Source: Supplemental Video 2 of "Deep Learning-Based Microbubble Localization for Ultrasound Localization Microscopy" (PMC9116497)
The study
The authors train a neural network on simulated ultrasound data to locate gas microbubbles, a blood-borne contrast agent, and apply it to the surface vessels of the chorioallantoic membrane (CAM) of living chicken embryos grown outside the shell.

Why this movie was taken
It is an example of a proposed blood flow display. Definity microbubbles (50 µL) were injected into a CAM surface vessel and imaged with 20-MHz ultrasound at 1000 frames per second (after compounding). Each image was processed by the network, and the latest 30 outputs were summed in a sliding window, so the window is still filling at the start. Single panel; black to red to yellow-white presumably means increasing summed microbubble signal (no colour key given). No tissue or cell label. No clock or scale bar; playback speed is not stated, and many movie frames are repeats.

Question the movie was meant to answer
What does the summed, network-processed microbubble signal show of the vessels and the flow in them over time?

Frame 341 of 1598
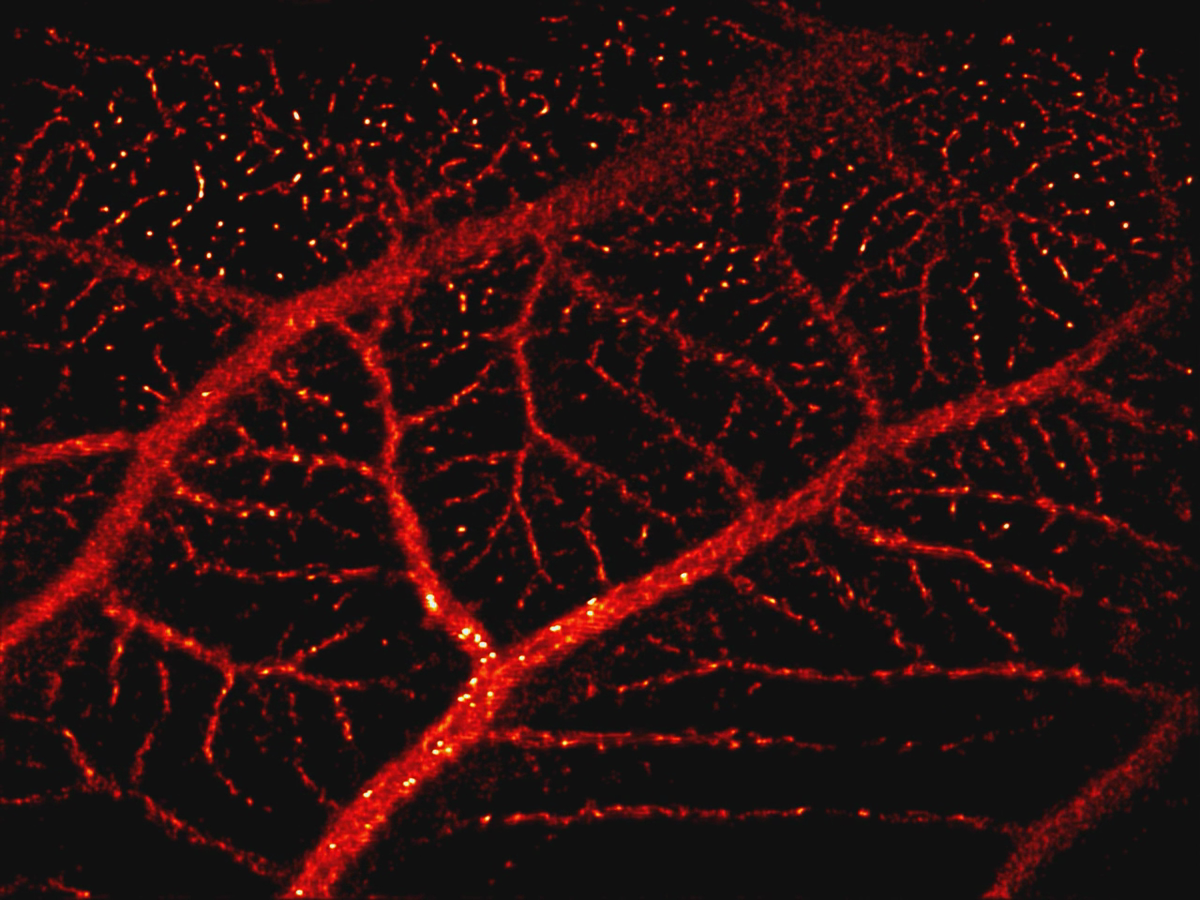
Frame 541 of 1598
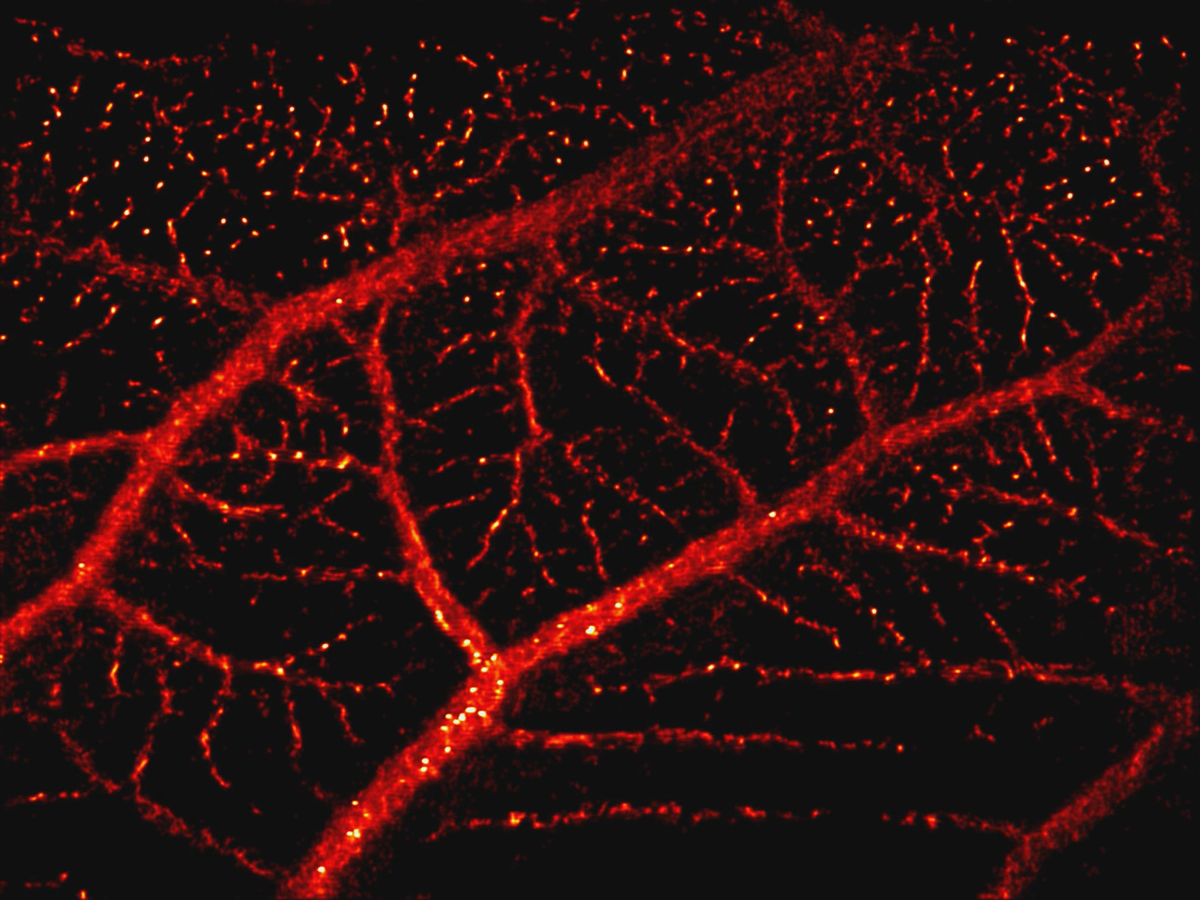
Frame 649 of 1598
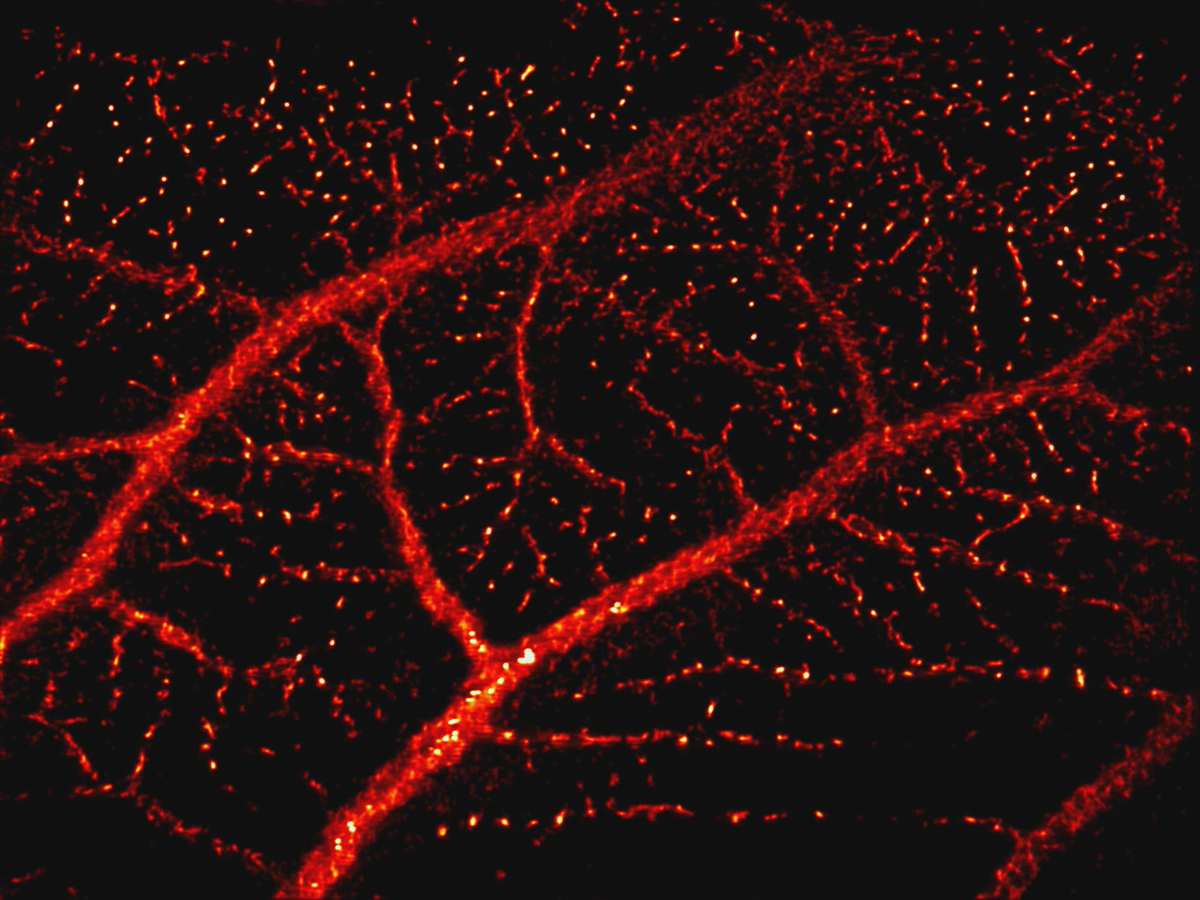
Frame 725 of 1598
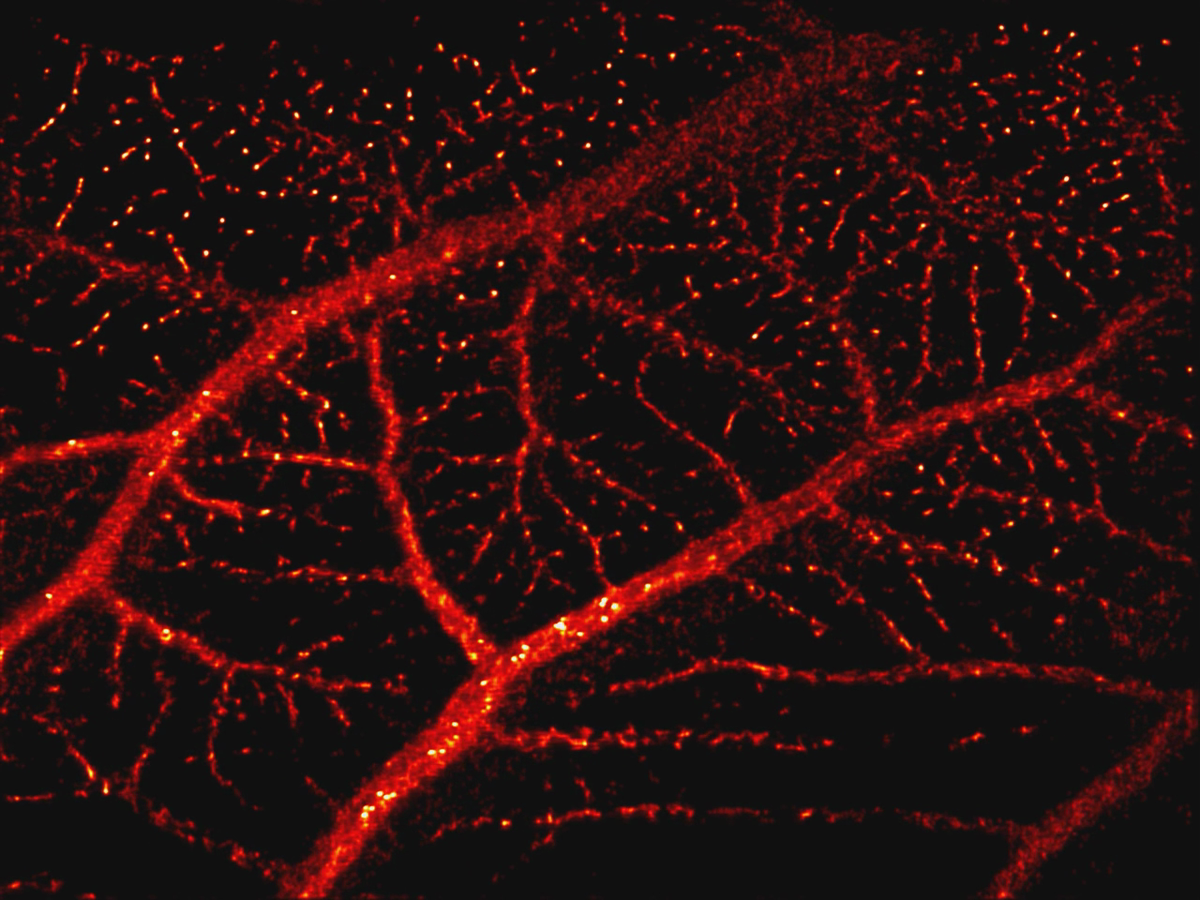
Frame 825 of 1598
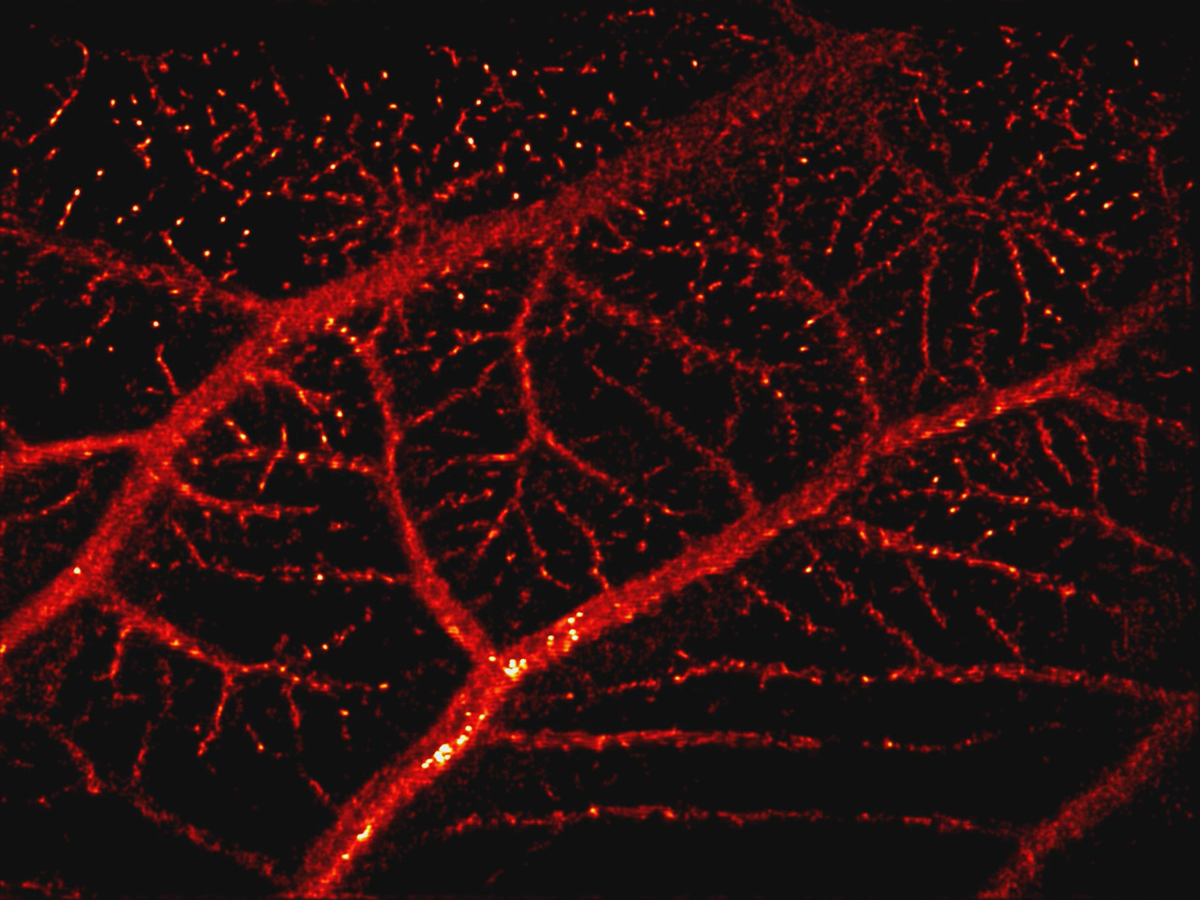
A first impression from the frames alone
The heartbeat survives the capillary plexus and appears in venules and veins with a delay. In successive recoveries the curved vessel's broad end turns diffuse first, its twigs then relink, and the venous tributaries and thin arm become continuous or smooth last (frames 341, 725-825, 1149-1349, 1553-1597). Earlier notes on the unprocessed recording put the venous speed swing about 30-45 ms behind an arterial branch. In many adult beds, small resistance arteries damp most of the pulse. A clear venous pulse suggests that the CAM bed is a low-resistance, weakly damping path, so phase delay across it could report capillary resistance or compliance. Similar delays have been reported, so the possible novelty is mapping the lag bed by bed.

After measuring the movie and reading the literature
Vein flow pulses about 35 ms behind arteries
In one chick embryo membrane, blood in the veins speeds up and slows with every heartbeat about as strongly, relative to its mean, as in the arteries but about 35 thousandths of a second later, with the smallest vessels in between; why it does so was not tested.

Untested first: there is one embryo and four beats, with no ECG, pressure or drug, and the main venous trunk flows too fast to track. The lag is measured; its cause is inferred.

Venous flow in this chick membrane does pulse with the heart, later than arterial flow. The processed movie smears motion, so I used the unprocessed version of the same recording, following speckle along 23 paths. Vessels were called arterial or venous by flow direction. Among reasonable fits, 9 of 9 veins peak later than all 5 arteries, by a median of 35 ms of a 402 ms beat, and the pooled lag is positive in 4 of 4 beats (16-45 ms). Fractional swing is 0.46 in veins and 0.54 in arteries. Single vessels are noisier: 31 of 40 vein-beats follow the reference arteriole, rt2 fails, and the arterial twig desc1b lags 32 ms by cross-correlation.

Local speckle decorrelation, which needs no path direction, agrees. At matched saturation, five arteries peak at -9 to 11 ms, seven plexus regions at 12-19 ms and five veins at 22-32 ms. At fixed lags the plexus overlaps some arterial twigs. Per beat, plexus follows arterioles in 4 of 4 and veins follow plexus in 3 of 4; phase does not rise steadily from artery to vein.

The reader's visual order is only partly right. Small venules do become smooth after arterial twigs, but the thin arm (18 ms) and the curved vessel's broad end (27 ms) do not fit it.

Membrane motion is beat-locked but too small, at most about 3% of the speed swing. Smoothing cannot explain a lag present before it.

Forward passage through a low-resistance, compliant bed is likeliest. Smoother venous waveforms fit it, though the thick arm is an exception. A backward pulse from the heart, cross-talk through tissue, and mixing of small arterioles with venules in the plexus signal are not excluded. Blood transit looks far too slow, judging from one poorly fitted plexus path.

The source paper's CAM text, Figs 12-14 and other movies contain no such timing. But Deep-SMV already reports a venous phase delay in the same membrane, read as capillary crossing time, and retinal work times the same delay. The main finding is therefore known. What may be new is its size, the near-equal swing, the plexus phase and the case against transit.

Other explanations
1. Retrograde venous pulse from the heart: about 15%. Needs phase along the trunk; the trunk could not be tracked, and large and small veins are equal within error (thick arm 29, h2 28, brA2 32). Not excluded.
2. Tissue cross-talk from pulsing arteries to veins: about 12%. Not tested directly.
3. Whole-membrane motion: about 3%. Motion is beat-locked (r2 0.57-0.81) but only 0.10-0.42 half-resolution px, at most about 0.04 px per 3 ms against swings of about 1.2 in h1-h3. Excluded by size only: h1, h2 and h3 all flow leftwards, so direction does not help.
4. Display or 30-image smoothing: about 2%. The lag is in the unprocessed recording by two measures.
5. Blood (microbubble) transit across capillaries: about 3%. One plexus path moved about 0.24 px per 3 ms, roughly 0.6 mm/s (poor fit, r2 0.10), so about 0.02 mm in 35 ms; an inference, not a transit measurement.

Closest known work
Nearest: PMC10461750 (Deep-SMV, opened). Same preparation and 20 MHz microbubble imaging. It already reports 2-3 Hz velocity cycling in feeding and draining CAM vessels and "a slight phase delay" in the vein, read as microbubbles needing time to cross the capillary space. Differs: no CAM lag in ms and no plexus phase in the text read (its figures were not viewed), and it says draining vessels cycle less. Left as new: the size of the lag, near-equal fractional swing, an intermediate plexus phase, and an argument against transit.
PMC11182162 (opened): human retina, artery-vein peak delay 2.7% of a cycle, amplitude ratio 0.59 in controls; here 8.8%.
PMC7214844 (opened): pulsatile human small cortical veins (116 of 146); delay is against the sagittal sinus, and tissue transmission is preferred.
PMC4696805 (opened): CAM arterial wall-motion phase maps; no venous flow lag in passages read.
PMC6303259 (opened) and PMC10945333 (opened): CAM capillary and microbubble imaging; no artery-vein delay in passages read.

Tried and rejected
Plain correlation-peak tracking jumped in fast vessels; a path-constrained tracker was used, still failing in the curved vessel, wide vessel and trunk. Fixed-lag decorrelation shifts phase with saturation (h1 -6, 2, 14 ms at 3, 6, 9 ms lag), so I compared at matched saturation. A steady artery-to-vein phase gradient across the plexus was looked for and not found. Smoothness in the processed movie reverses in wide vessels. Assumed period matters little: lag 34-36 ms for 380-425 ms. Half-rise of h2 comes 42-66 ms after h1/h3 in three beats; over six veins 16 of 18 vein-beats are later than h3, the exceptions being one beat each of thin arm and latL. An earlier argument that h1 and h2 flow in opposite directions was wrong (both flow leftwards) and was dropped. The first part of a check ended in an error in one empty bin; a check redid that part.

